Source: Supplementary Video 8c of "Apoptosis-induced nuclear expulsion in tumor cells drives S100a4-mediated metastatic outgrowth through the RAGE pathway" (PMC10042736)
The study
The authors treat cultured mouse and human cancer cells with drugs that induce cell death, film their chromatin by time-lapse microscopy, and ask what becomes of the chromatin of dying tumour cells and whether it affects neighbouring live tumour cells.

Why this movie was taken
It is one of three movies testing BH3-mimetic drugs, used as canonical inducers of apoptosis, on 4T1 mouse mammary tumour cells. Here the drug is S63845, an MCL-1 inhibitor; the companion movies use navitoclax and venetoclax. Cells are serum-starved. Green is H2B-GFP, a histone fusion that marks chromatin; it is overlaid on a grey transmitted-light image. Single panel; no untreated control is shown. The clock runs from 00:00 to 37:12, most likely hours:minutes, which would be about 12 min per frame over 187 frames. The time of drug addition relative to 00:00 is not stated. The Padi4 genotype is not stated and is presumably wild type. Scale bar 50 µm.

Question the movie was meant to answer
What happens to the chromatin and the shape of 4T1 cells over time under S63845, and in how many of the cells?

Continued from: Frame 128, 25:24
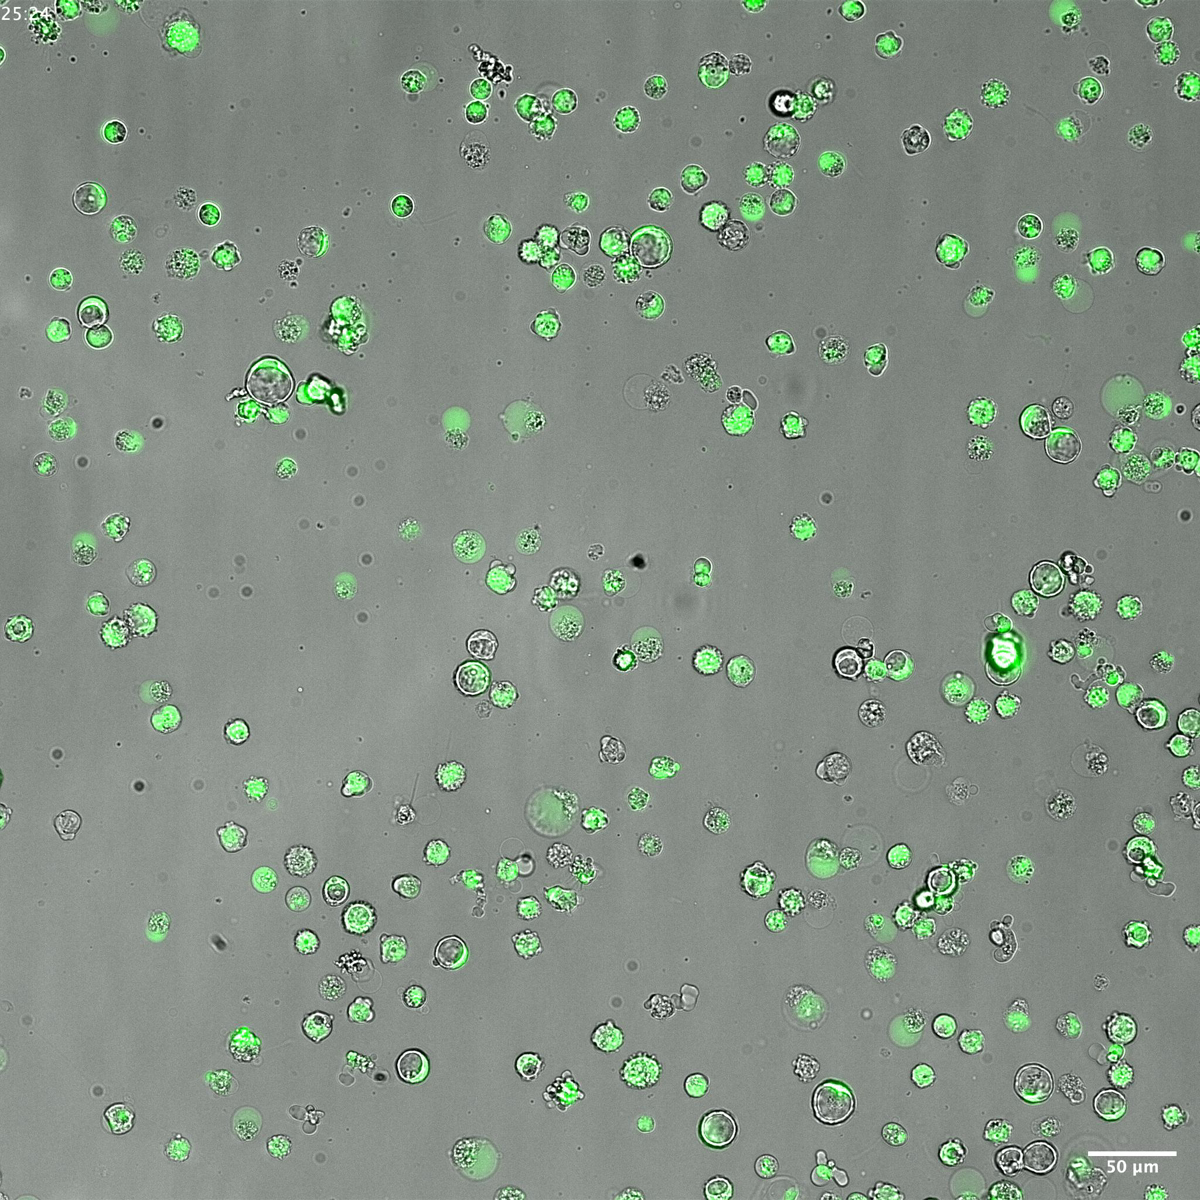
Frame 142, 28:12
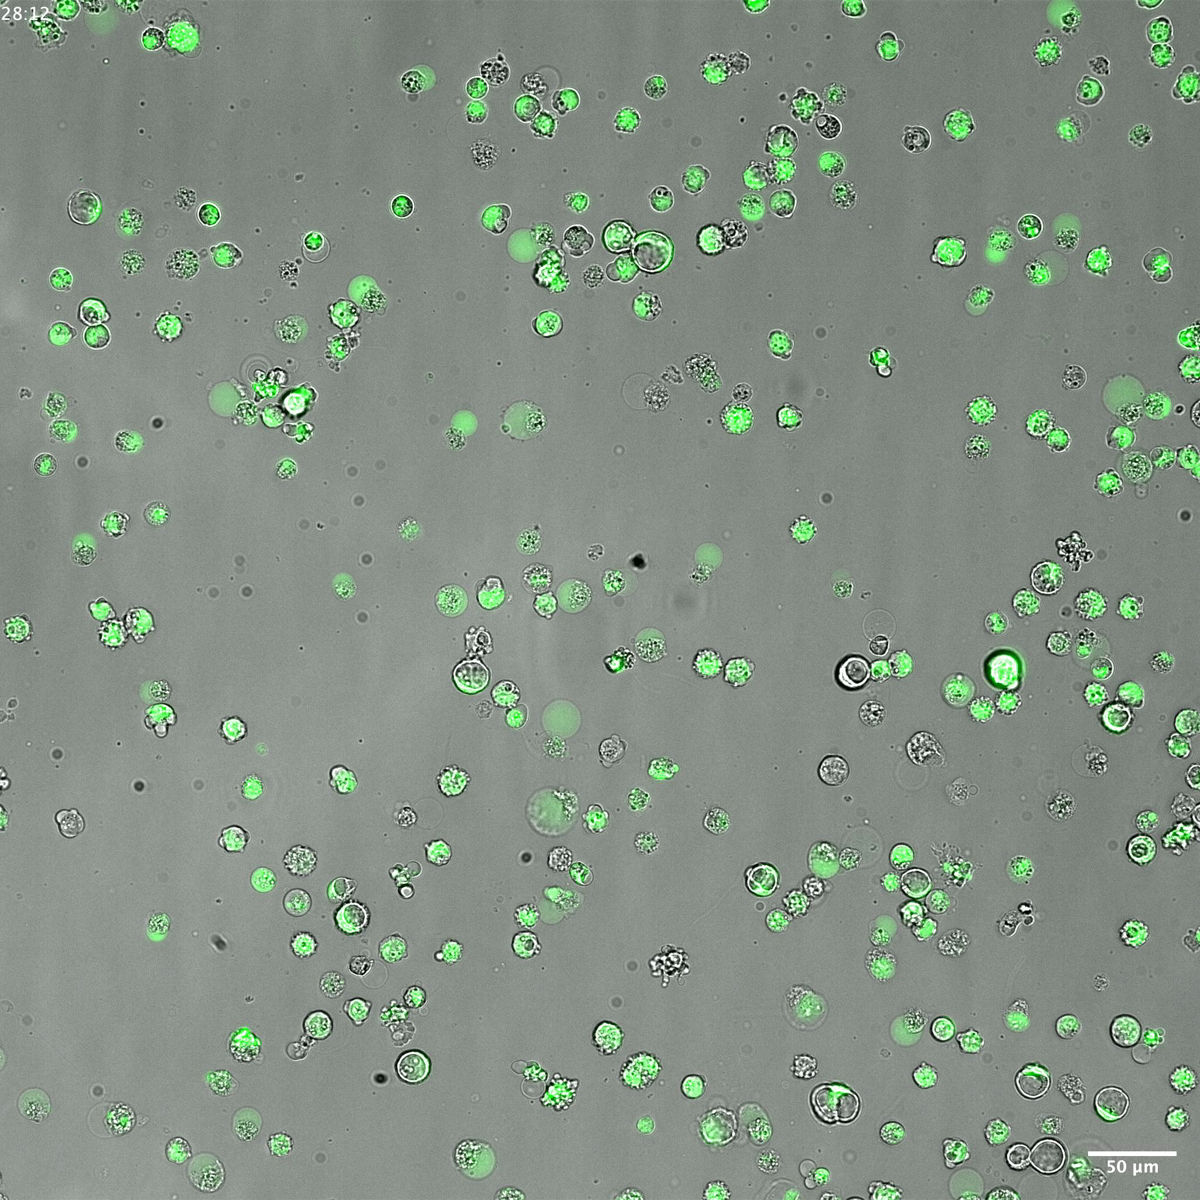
The cells now show both fates of vacuolation, recovery and death, alongside further chromatin releases. In the left-hand cluster, the large vacuolated cell begins shrinking by 26:24 and by 26:48 has collapsed into ragged material, with a pale blister and an even H2B-GFP lobe beside it. The vacuolated cell probably contracted and ruptured, although in such a crowded group the lobe could be a neighbour's. Above it, a smaller vacuolated cell tightens around compact chromatin by about 27:12, then gains a thin balloon without dispersing it: the membrane can fail while the chromatin holds. Two touching vacuolated cells in the right half instead turn knobbly with H2B-GFP contained, presumably having lost fluid.

Near the centre, a two-lobed cell keeps compact chromatin to 25:48, then is a remnant with a faint lobe by 26:24. In the upper-middle group, another lobe appears by 26:24 and later seems to shift around the cluster.

The dark-rimmed collapsed cell and two upper-left spheres remain unruptured, supporting a long-lived shrunken stage.

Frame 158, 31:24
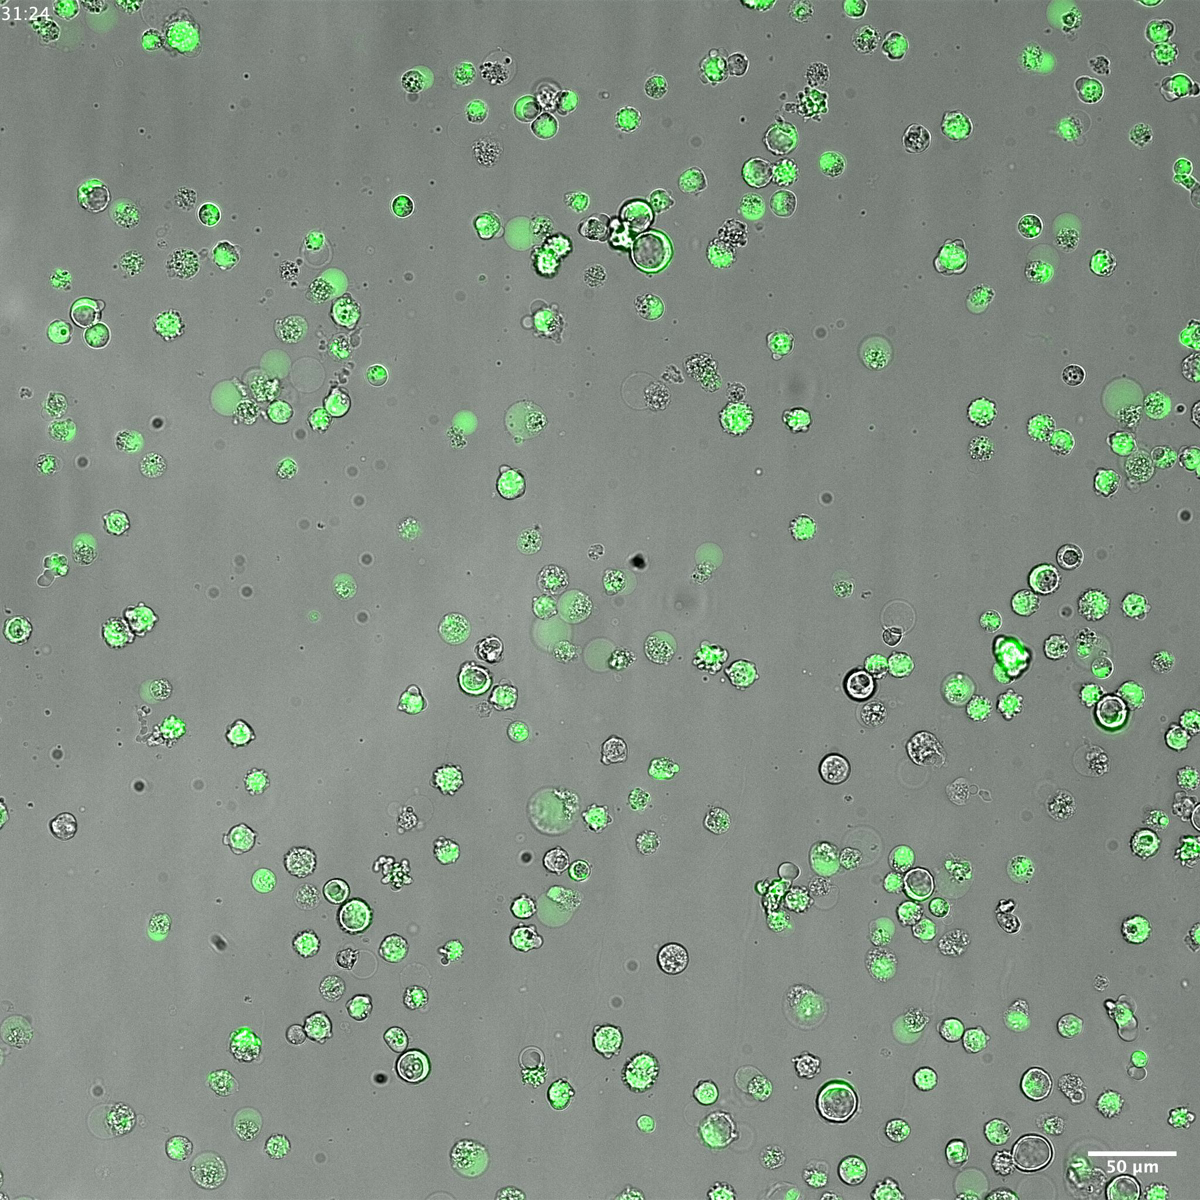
The central cell now completes the path from swelling to chromatin release. Vacuolated until 21:12 and contracted since about 23:30, it keeps compact H2B-GFP to 28:48, sprouts pale balloons by 29:12, and by 29:48 is a grainy remnant beside a faint, even lobe. The shrunken stage thus lasted over five hours, then ended within about an hour, fitting caspase-driven contraction followed by secondary lysis and release. It repeats the order seen in earlier single cells and shows that a cell which loses its vacuole can still die hours later. The two upper-left spheres still have not ruptured.

New collapses continue. A vacuolated cell right of the lower centre becomes a ragged, refractile cluster between 29:12 and 30:24, and a small cell among the vacuolated ones in the upper middle contracts darkly by 31:24. Raggedness is not always terminal: an H2B-GFP-negative cell in the lower centre rounds up.

A blebbing cell with contained chromatin travels steadily away from the central cluster, but a released lobe with its remnant drifts the same way, so this may be passive rather than bleb-driven migration.

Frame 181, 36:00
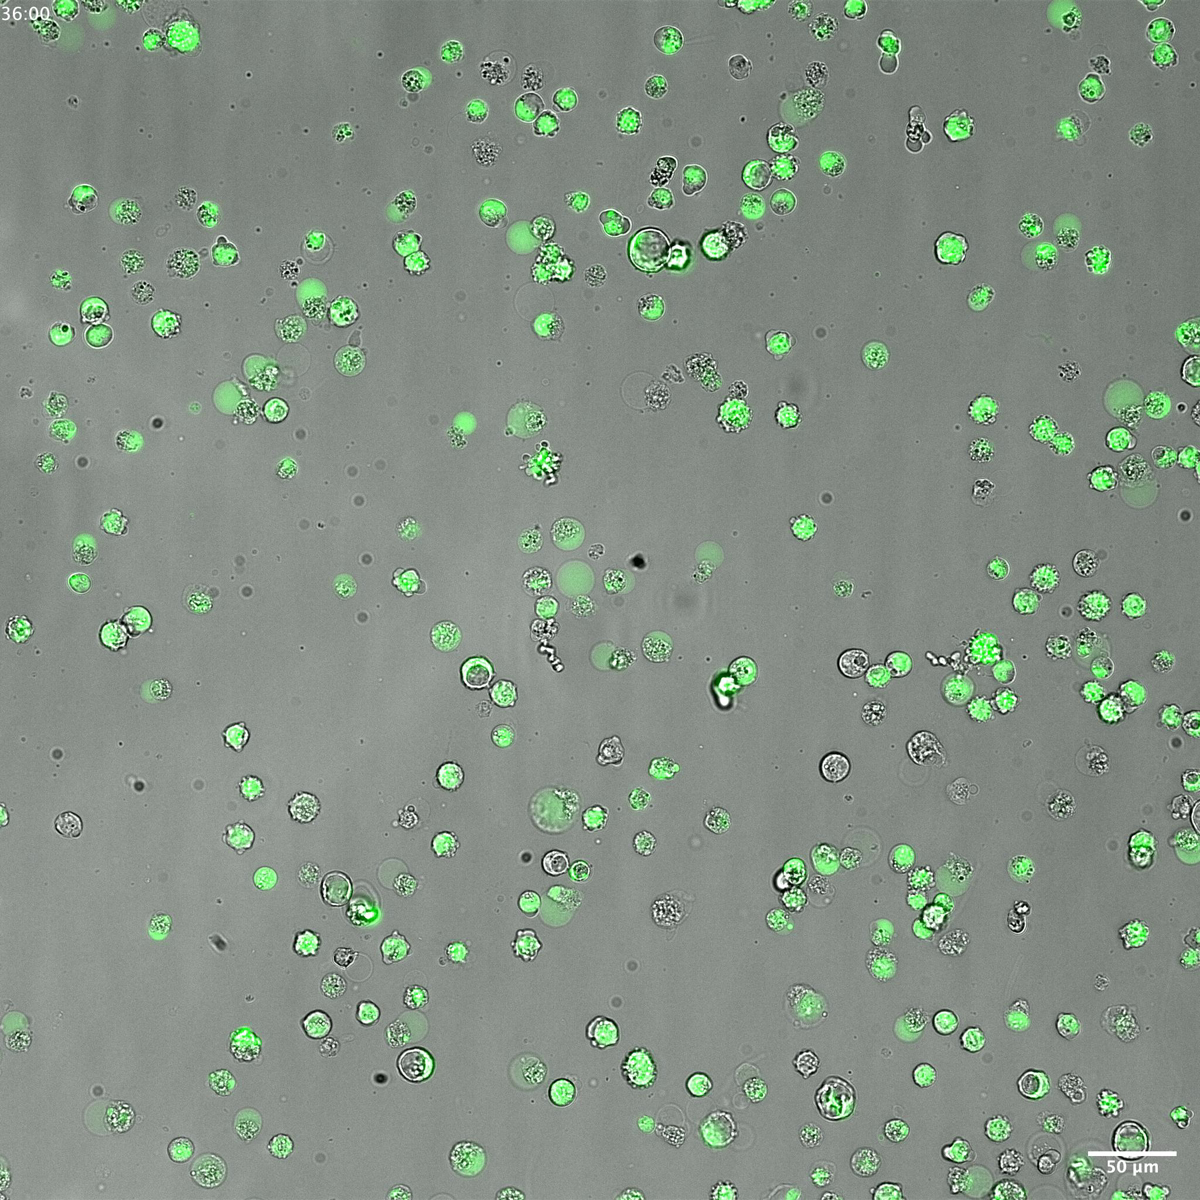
Several cells are now visibly taking themselves apart, and some vacuolated ones are contracting abruptly. A lobed cell above the centre stays compact to about 33:00, then between 33:36 and 36:00 spreads into branching blebs, with H2B-GFP becoming uneven and lumpy. Nearby, an H2B-GFP-poor cell draws out a string of beads, and another string lies beside the bright ragged cell at the right. These resemble the beaded protrusions of apoptotic monocytes, which exclude nuclear contents (PMC4490561), though passive membrane drawing remains possible.

In the upper-middle group, a large vacuolated cell keeps its clear space to 34:24, but by 35:12 a ragged, bright, contracted cell sits in its place, probably after losing fluid during apoptotic contraction. A lower-left vacuolated cell also collapses beside a pale blister, whereas one at the right turns knobbly with chromatin contained.

The two long-quiet upper-left spheres end differently. One becomes a grainy remnant with a faint H2B-GFP lobe between 33:00 and 34:24, supporting shrinkage followed by secondary lysis. The other loses its dark rim at 32:36 and turns grainy, but its H2B-GFP stays in place, so loss of membrane integrity does not always free the chromatin. Many cells still contain their chromatin; S63845's share remains unproven.

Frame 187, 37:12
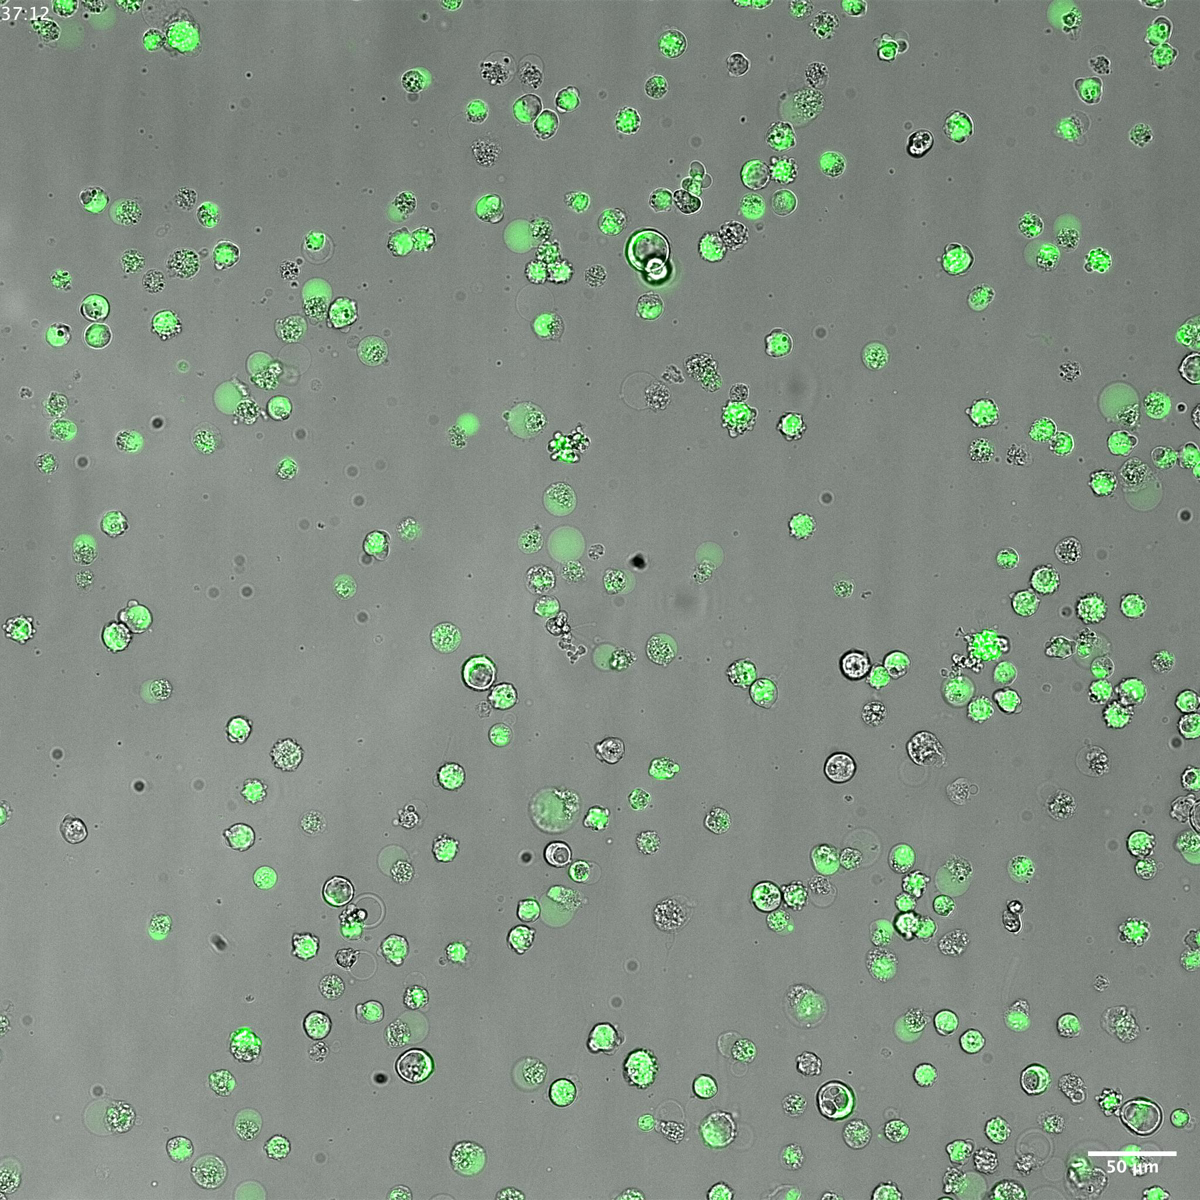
The cells that were taking themselves apart go further, but a dense, ragged shape still does not predict rupture. The branching cell above the centre spreads its lobes apart, with H2B-GFP lumped in some and absent from others, as expected when apoptotic bodies form and share chromatin unequally; the pieces still cling together. The nearby bead string folds into a loose cluster, so its beads probably remain tethered.

Right of centre, a bright, dark-rimmed lobed cell becomes an ordinary knobbly cell with contained chromatin by 36:36. Such a look can reflect transient contraction or a cell lifted off the focal plane, so I probably counted some collapses too readily. At the lower left, the collapsed cell has a wide, pale balloon and less intense H2B-GFP, without clear dispersal.

At the movie's end, death remains asynchronous: lysed remnants with even lobes lie among blebbing and vacuolated cells whose chromatin is contained. The lobe released at about 01:30 in the lower middle is still as bright as when it formed, so its histone is being held, probably in chromatin gel or membrane, rather than draining away. Apoptosis ending in rupture and chromatin release is the best-supported route, but S63845's share needs a control.

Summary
MCL-1 normally restrains mitochondrial BAK. S63845 blocks it, so caspase-driven contraction, blebbing and chromatin breakdown are expected where BCL-XL cannot compensate. At 00:00 the 4T1 cells were mostly round and unspread, with contained H2B-GFP, although some already blebbed. The first cells released their chromatin within four hours: each blebbed, contracted, swelled and became a grainy remnant beside a smooth lobe of dim, even H2B-GFP. By 04:12 many other cells carried clear compartments that pushed chromatin into crescents. The compartments enlarged by 13:48; some cells then expelled fluid and turned knobbly, while others collapsed.

Releases continued one by one and became more frequent from about 16:00. Several single cells show the whole order, from blebbing through a quiet, shrunken stage to swelling and release. The central cell was vacuolated to 21:12, contracted by 23:24, stayed compact for over five hours and released by 29:48. This fits nuclear expulsion, which other work reports in apoptotic tumour cells including 4T1, after apoptotic-body formation (PMC12317086); passive secondary lysis is not excluded. Lasting apoptotic fragmentation stayed uncommon, and most cells ended with contained chromatin.

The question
The movie answers this partly. Shape changes are clear: nearly all cells bleb or turn knobbly at some time, many vacuolate, and some contract or break into lobes. Chromatin stays compact in most cells, but a growing minority release it into an expanded, even lobe: about 3 lobes at 04:12, 7 at 13:48, 15–20 at 22:36 and roughly 35 at 37:12, among about 200 cells and remnants. These counts are rough, because faint or overlapped lobes are missed and cells drift in. Sharp transitions include 01:12–01:36, 03:36–03:48, 12:00–12:12, 14:12–14:24 and 17:36–17:48. Without a control, caspase reporter or drug-addition time, S63845 cannot be separated from starvation or detachment.

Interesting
1. Vacuolation is often lost quickly. Cells shed large, clear spaces within about half an hour while keeping their chromatin, suggesting expelled fluid, but this is not necessarily recovery: the central cell did so after 21:12 and contracted to die about two hours later. I am confident of the shape change, not of the compartment's identity. ER, endosome and fluid-phase dyes would identify it; vehicle and BAX/BAK-deficient cells would test drug dependence.

2. The H2B-GFP lobe usually sits on one side and stays beside its remnant. The first to form kept its signal from 01:36 to the end, over 35 hours, so the histone is retained. It could be decondensed chromatin gel inside stretched membrane, or freed histone in a sealed bleb. DNA and membrane dyes, DNase and photobleaching would distinguish them; Padi4 loss and citrullinated-histone staining would test active decondensation.

3. Membrane failure and chromatin release are separable. At least five compact spheres lost their refractile rim, often within one frame, yet kept most H2B-GFP in place, while others went on to release after minutes to hours. The shrunken stage lasted from under an hour to many hours, so a separate trigger may control expulsion. This rests on few cells and on loss of refractility as a sign of permeability; live caspase and membrane-permeability reporters, with caspase or NINJ1 inhibition, would test it.

